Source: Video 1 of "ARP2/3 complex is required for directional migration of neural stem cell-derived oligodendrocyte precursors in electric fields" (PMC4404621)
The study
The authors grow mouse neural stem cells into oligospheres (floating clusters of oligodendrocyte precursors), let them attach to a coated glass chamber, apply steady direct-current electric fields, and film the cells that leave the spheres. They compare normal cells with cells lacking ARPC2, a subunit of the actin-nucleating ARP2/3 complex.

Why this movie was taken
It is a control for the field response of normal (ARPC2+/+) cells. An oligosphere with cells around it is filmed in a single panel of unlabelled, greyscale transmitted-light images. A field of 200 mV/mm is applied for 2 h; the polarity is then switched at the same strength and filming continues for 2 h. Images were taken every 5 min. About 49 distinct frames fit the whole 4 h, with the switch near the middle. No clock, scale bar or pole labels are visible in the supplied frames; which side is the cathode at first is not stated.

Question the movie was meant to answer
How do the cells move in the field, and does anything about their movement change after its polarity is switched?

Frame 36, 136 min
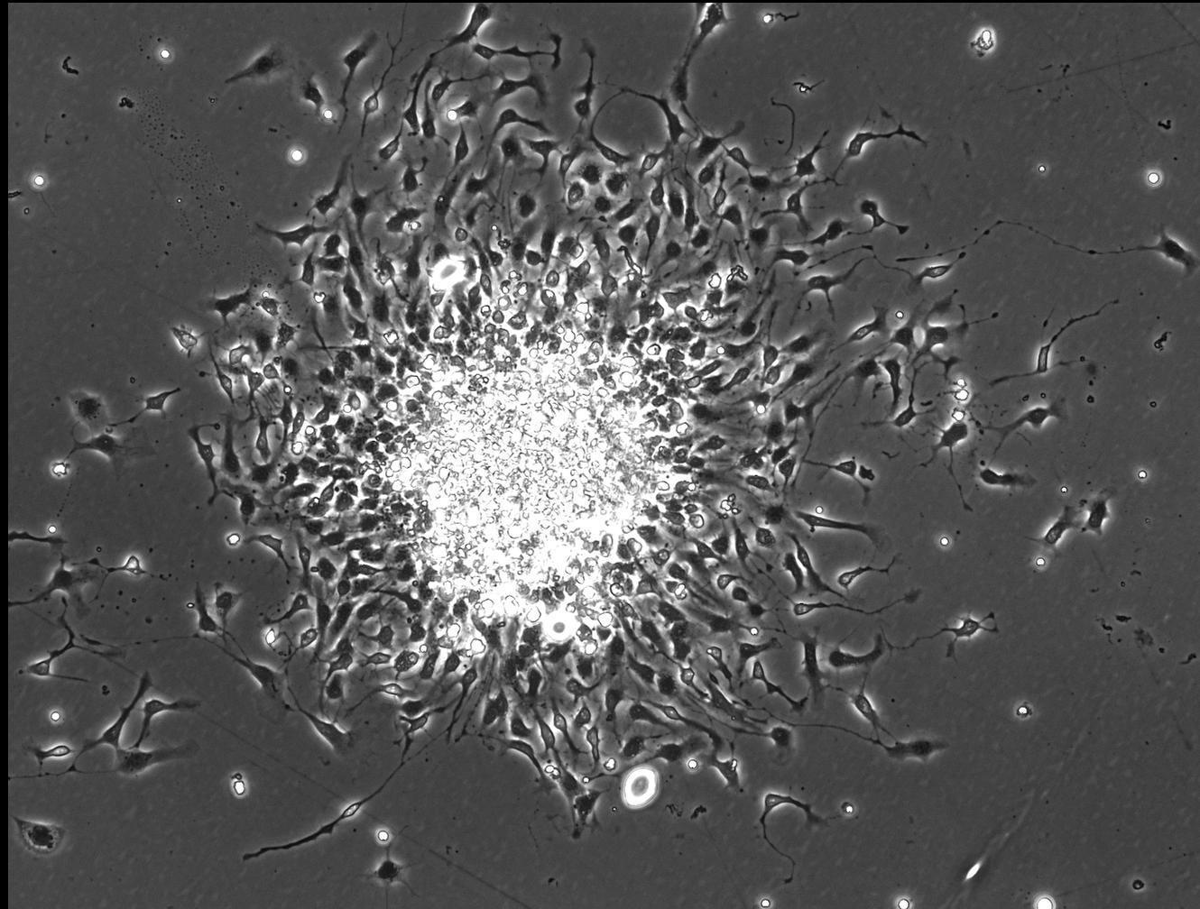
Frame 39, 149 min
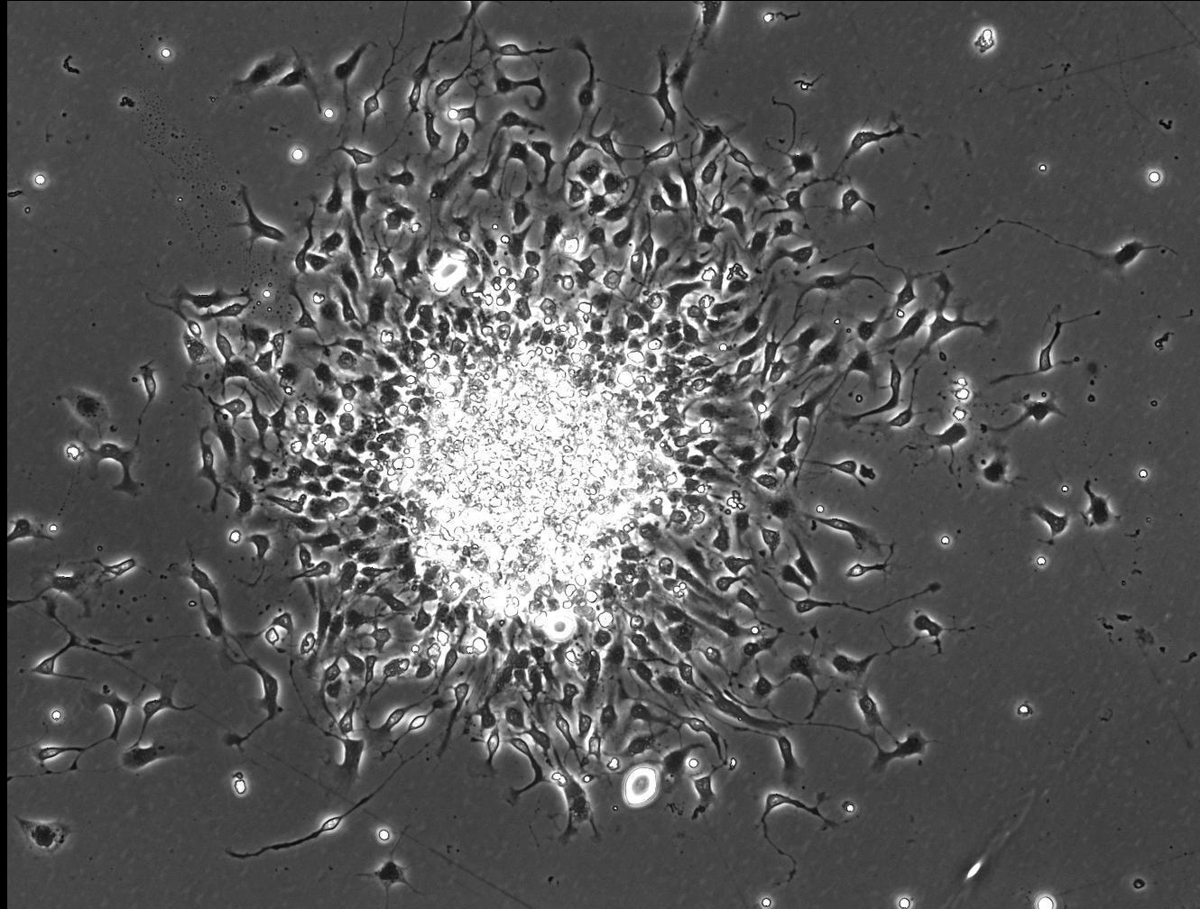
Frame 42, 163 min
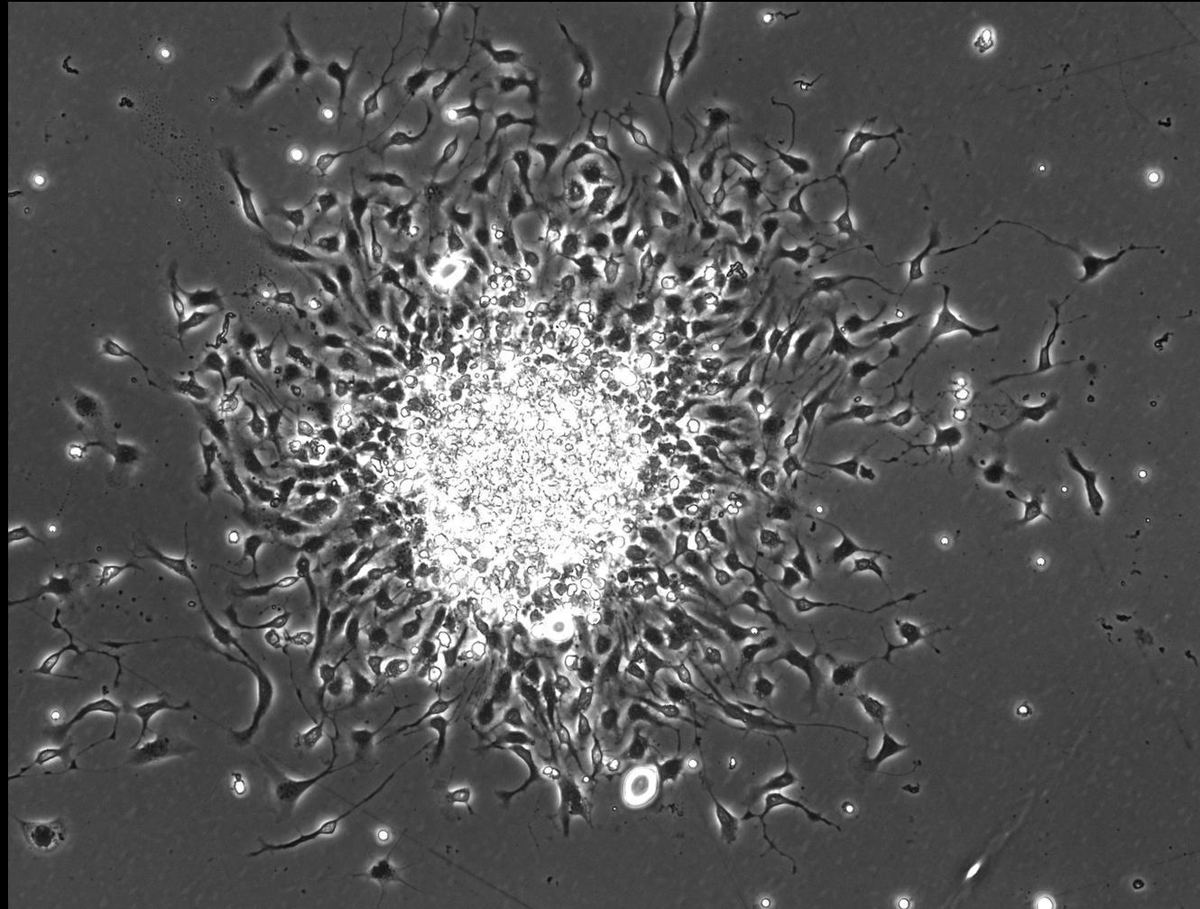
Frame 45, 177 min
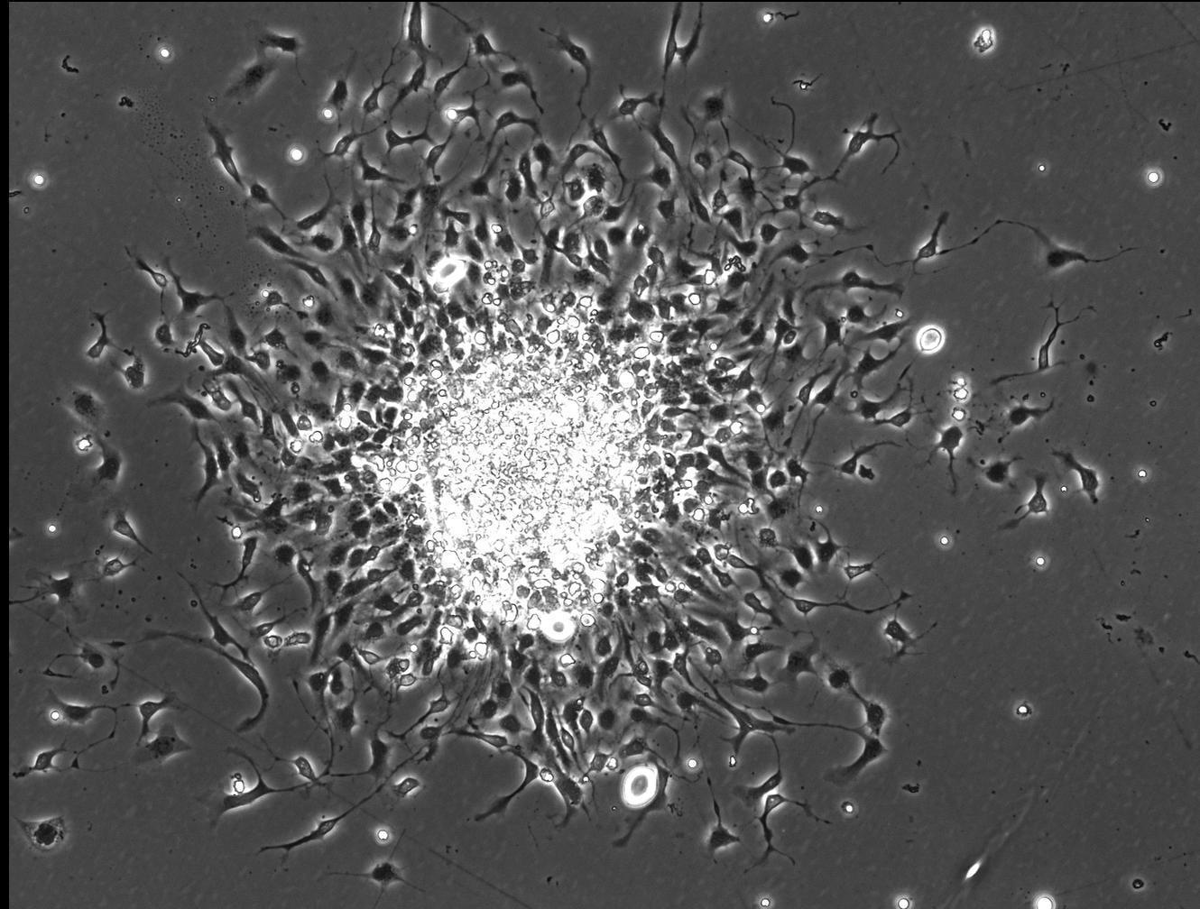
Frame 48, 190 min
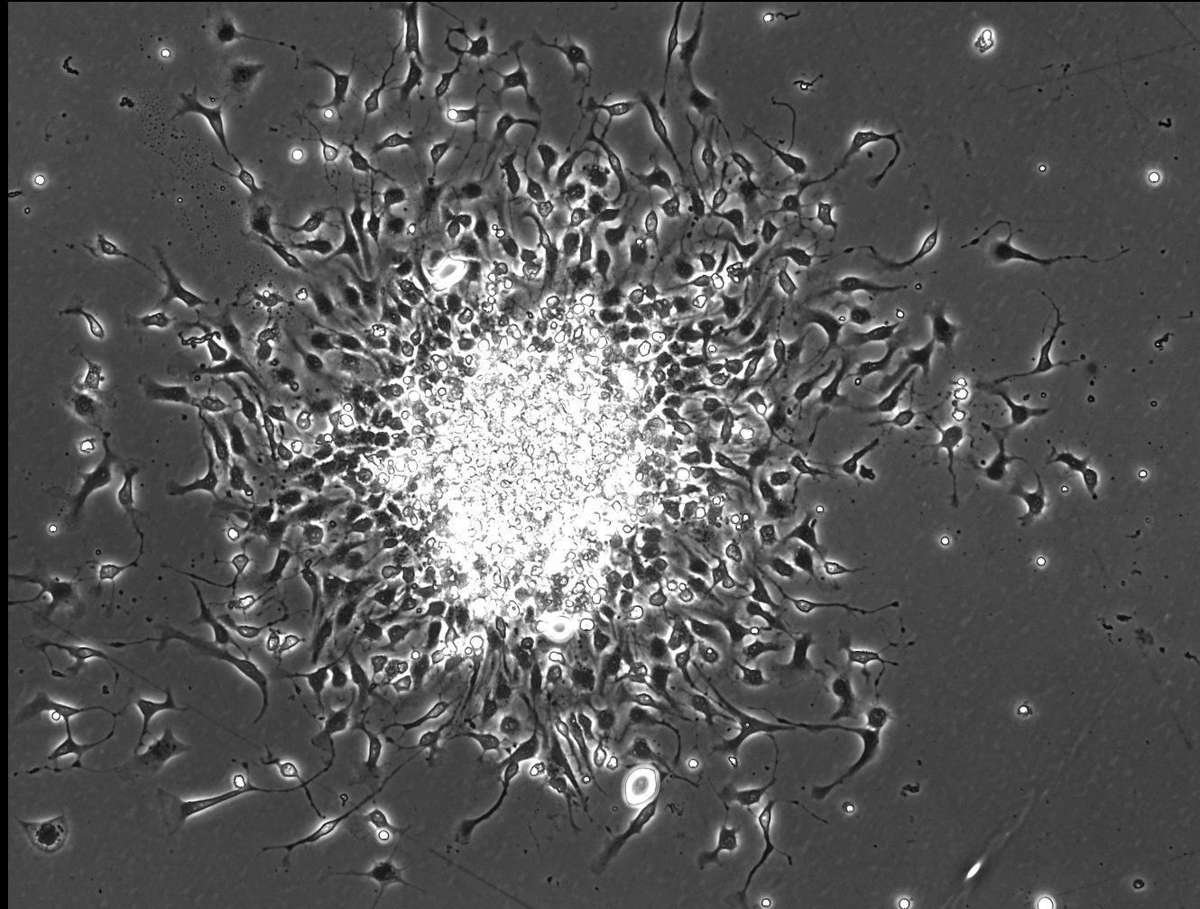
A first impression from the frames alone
The leading cell reverses by swapping ends and leaves its old front anchored as a long tail. Seen: before the switch the soma travels outward with a thin, beaded tail toward the halo. About 10-15 min after it, the soma retreats along that tail without a U-turn. The old front becomes a thin outward tail whose end stays almost fixed to the end of the film. Known: elongated cells can reverse either by turning a front or by exchanging front and rear. Inference: the surviving tail and its adhesions may be a ready-made second front, so a cell that still has a tail could re-aim faster. The held old front also suggests that a front can turn into a non-protrusive anchor without detaching.

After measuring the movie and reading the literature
Migrating brain precursor swaps ends when field flips
After the electric field is reversed, one lone precursor cell backs up without turning round by spreading a new front beside the base of its tail, while its old front thins into a thread that shortens for about an hour and then nearly stops moving.

What cannot be settled comes first. One switch, a handful of separable cells and no labels mean that neither faster re-aiming by tailed cells nor adhesive holding of the old front can be tested. The measurements available lean against the first.

Title cards show the cathode first on the right, then on the left, so the post-switch period is frames 36-59.

The lone precursor at the upper right reverses without turning round. It had advanced right with a long beaded tail. By the second post-switch frame its leading lamella has narrowed, a new lamella spreads around the base of the tail and the cell body is moving back: about 5-10 minutes, sooner than the first reader thought. The former front trails as a thin thread, continuous with the old front through frames 36-42.

Two parts of the description need correction. By eye, the thread shortens about 68 pixels over 55 minutes and only then nearly stops, losing about 17 more in the last hour. An automatic trace is noisy in the early part but agrees that the tip is nearly still late. And the body does not follow the tail: it lies up to 29 pixels off it, while the tail becomes a side loop and its far end retracts.

Of four reversing cells followed closely, one kept its old front as a long, nearly still thread. A second tailed cell drew out similar threads, but they shortened with it; the other two left no lasting thread in the frames viewed. A long-tailed cell made its new lamella below its tail and turned slowly. A tail-less cell made an opposite process within about 10-15 minutes, much like a tailed one. The named, tailed cell did begin earliest, but four cells cannot support a comparison.

Cause is likely but not proven. Flow across the halo changed sign after the switch; on this cell's flank it changed later and more weakly. The cell had already slowed half an hour earlier, and an isolated cell in Video 2, without a field, reversed twice by a similar exchange.

The paper reports the reversal and its averages. Fig 3A,B arrow what appears to be this cell; Fig 3E shows another tailed cell with its former tail arrowed just after the switch. Neural precursors are known to reverse within 15 minutes, and Schwann cells to reverse with the old tail as new front. What remains new is one cell's held thread.

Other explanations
1) The tail is a ready-made second front that speeds re-aiming (about 8%). Tests needed: tailed against tail-less delays in many cells, and cutting tails. The first cannot be done with these few cells; the second is an experiment. For: first lamella at the tail base in the named cell; among the cells followed, the named cell (tailed) began earliest. Against: its far tail retracted and the soma left the tail; tailed cell E made its lamella below its tail, and its soma turned slowly; tail-less A made a new process by about 10-15 min, similar to tailed C at about 10 min.
2) The old front becomes a lasting anchor (about 10%). Test needed: adhesion markers; none exist. For: last-hour near-stillness in 1 of 4 cells. Against: about 68 px earlier loss; residual fan; in C the threads shortened with the cell within about 50 min; E and A left no lasting long thread in the frames viewed.
3) Spontaneous swap coinciding with the switch (about 15%). For: pre-switch slowing; spontaneous swaps without a field. Against: halo-wide change at the same time.
4) Drift or splice artefact (under 3%): fiducial steady, title cards are the only splice.
5) The outward thread is a new process: under 5%; it is continuous in frames 36-42.
These rivals overlap with the main explanation and need not sum to 100%.

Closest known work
Nearest: PMC3522601 (opened at passages), cultured Schwann cells: after the front collapses the soma reverses, 'with the original trailing tail becoming a new leading front'. Same: end swap in a bipolar glial cell. Differs: local drug gradients, not a field.
PMC3166127 (opened at passages), neural precursors: after field reversal 80% of 45 cells reversed within 15 min, the earliest at 3 min. Same: response and delay. Differs: no swap or tail fate in the passages read.
PMC5133942 (opened at passages): OPC leading processes orient to the cathode; no reversal passage found.
PMC8595366 (abstract only): the rear of strongly polarised neutrophil-like cells is refractory to new input.
PMC5498622 (title and abstract only): polarised myosin II in olfactory ensheathing cells.
Left as new: only the single-cell detail that an old front stayed as a nearly still long thread for about the last hour.

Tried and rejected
Whole-process segmentation broke at thin parts and lost the soma after frame 50, so tip positions were eye-read. The automatic tip trace disagreed by up to about 30 px at frames 43-44. A first optical-flow run returned nothing; the repeat had a known-shift control. Flow after frame 42 was not used. Distances to the traced tail at frames 36-37 are not meaningful because the trace ends near x=1150. A tail-versus-no-tail speed comparison was not made: four reversing cells (three tailed, one not) are too few.

